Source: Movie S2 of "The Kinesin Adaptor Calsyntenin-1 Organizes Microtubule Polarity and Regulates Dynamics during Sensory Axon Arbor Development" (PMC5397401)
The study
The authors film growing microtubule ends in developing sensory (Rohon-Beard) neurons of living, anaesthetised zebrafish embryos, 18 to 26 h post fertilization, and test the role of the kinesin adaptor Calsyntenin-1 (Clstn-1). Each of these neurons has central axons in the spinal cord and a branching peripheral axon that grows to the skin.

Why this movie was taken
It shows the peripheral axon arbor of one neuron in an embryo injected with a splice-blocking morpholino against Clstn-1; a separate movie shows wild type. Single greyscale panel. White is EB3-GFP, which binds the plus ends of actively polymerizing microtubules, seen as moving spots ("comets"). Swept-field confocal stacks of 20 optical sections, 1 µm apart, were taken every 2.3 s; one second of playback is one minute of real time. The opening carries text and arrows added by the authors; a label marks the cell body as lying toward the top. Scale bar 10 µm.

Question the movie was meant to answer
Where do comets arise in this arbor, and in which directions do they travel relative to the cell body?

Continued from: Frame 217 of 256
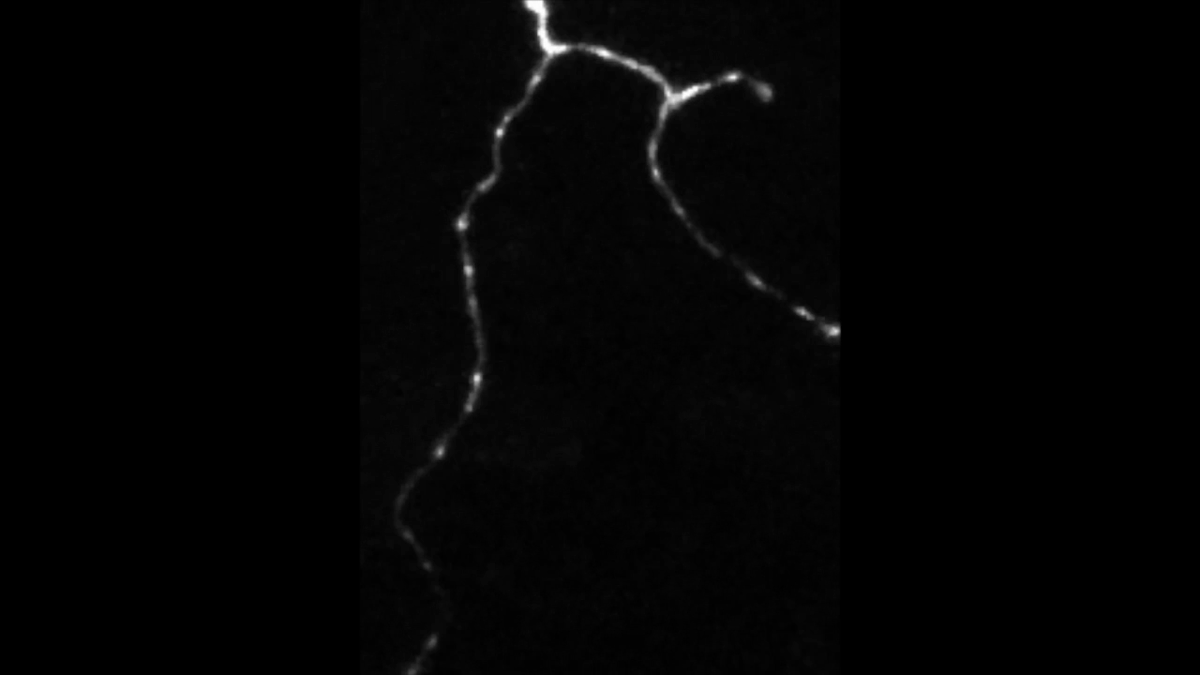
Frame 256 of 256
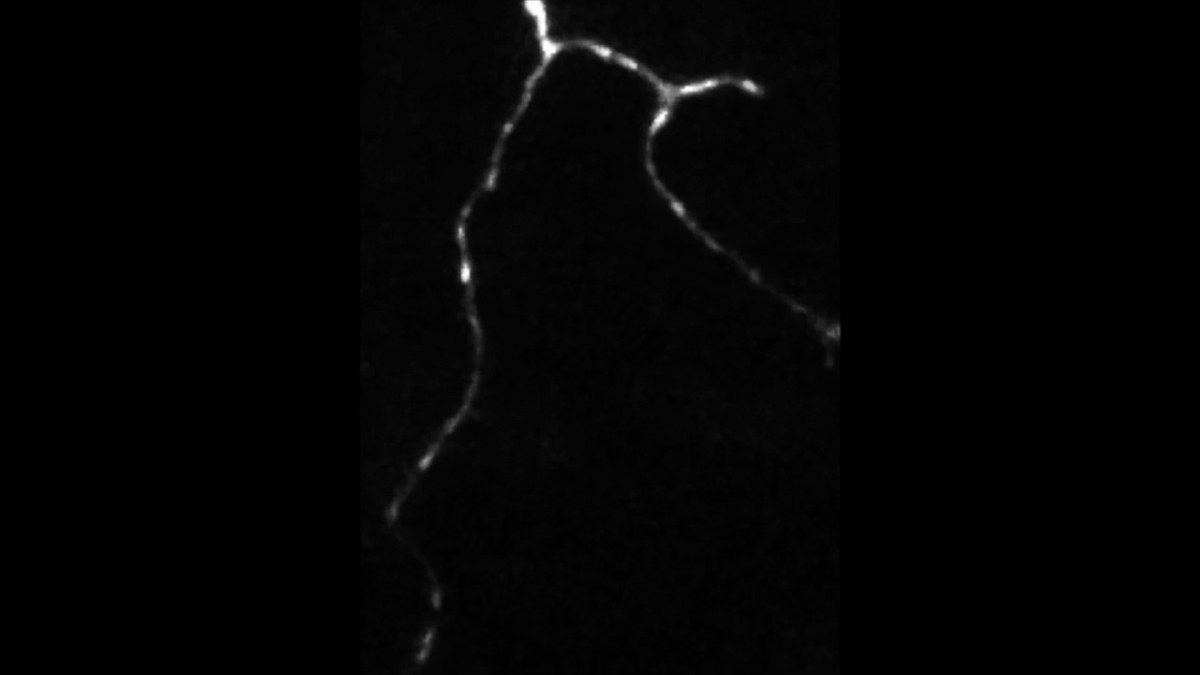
The second fork receives growing microtubules from the parent branch and passes them on, while a retrograde comet runs up the proximal long daughter. Over nearly 80 s, a strong EB3-GFP signal travels down the parent branch, fills the fork, then leaves as an elongated bright bundle in the base of the slender branch. This is strong evidence that many of the fork's comets arrive rather than start there, though nucleation at the fork is not excluded.

In the long daughter, two comets meet above the kink, then separate: one continues outward, and the other runs about 3.5 µm toward the cell body in some 50 s, close to the first fork. The shaft above keeps nearly the same length, so its straightening does not explain the run. This end probably belongs to a microtubule with its plus end facing the cell body. Other comets stay outward-bound, including a bright one that creeps past the bend and others that round the distal bend.

The comet train runs to the slender tip, where the EB3 cluster brightens and then dims as a short side prong appears, perhaps as ends lose their caps; the tip lies at the edge of the imaged field, so some signal may simply leave it. The short process loses its bulb as EB3 spreads along it. Whether Clstn-1 loss makes inward runs commoner needs counts against wild type.

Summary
Growing microtubules extend through this Rohon-Beard arbor, and EB3-GFP marks their polymerizing plus ends. In axons generally, plus-end-out arrays give kinesins an outward track. Frames 1 to 31 hold one time point, so the real record covers roughly 7.6 min.

In its first 1.5 min (frames 33–73), comets advanced outward in the long daughter and slender branch at about 0.1 µm per second, and the slender tip moved forward; short inward runs appeared at the proximal bend of the long daughter and in the parent of the second fork. Just before 2 min (frame 78), a comet appeared midway along the long daughter and then ran inward. From about 2 to 4.5 min (frames 83–166), the short process sent two comets back to the second fork, lost its bulb and later hooked its tip, while the fork fed the slender branch. In the last 3 min (frames 166–256), signal passed from the parent branch through the fork, another comet ran inward in the proximal long daughter, and that kinked shaft partly straightened.

Comets cross and overlap near the forks, so some matches there could be wrong.

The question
Most comets travel away from the cell body, in every branch. A minority run toward it. The clearest are in the long daughter (about 5 µm inward, frames 78–103, and 3.5 µm, frames 231–256), the parent of the second fork (about 3 µm, frames 66–82) and the short process (two runs of 2 to 3.5 µm, frames 89–122). A shorter run at the proximal bend (frames 31–36) is probable, as are others in the parent branch. The authors' three arrows fit the starts of the early proximal run, the midshaft run and the parent-branch run. In the slender branch I found only outward runs beyond its base.

Origins are mixed. Comets reach the second fork from the parent branch (frames 133–146 and 166–256). One starts midshaft in the long daughter. One leaves the fork for the slender branch when no comet is arriving from the parent (around frames 105–118), so it began at the fork or turned in from the short process. The paper's wild-type movie also shows mostly outward comets with a few inward ones, and in wild-type neurons of this type most comets are anterograde (PMC9596160), so the size of any Clstn-1 effect cannot be judged from this arbor alone.

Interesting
1. The short process sends growing ends back to the second fork, and a comet enters the slender branch soon after the first arrives. A microtubule might grow from one daughter into the other around the fork. The inward runs are clear; the turn is a guess. Faster imaging at the fork, with a second label on the microtubule lattice, would test it.

2. The short process repeatedly gains and loses a terminal bulb, with little net extension, while the slender tip advances early and then reaches the edge of the field. The short process may be exploring or stalled. I am confident of the remodelling, not its cause. Actin and EB3 imaged together over hours would show whether it grows or retracts.

3. The proximal long daughter kinks by frame 166 and partly straightens by frame 256, suggesting changing tension or pressure from surrounding tissue. The shape change is clear; the mechanism is a guess. Labelling neighbouring skin cells, or cutting the distal axon with a laser, could separate these.

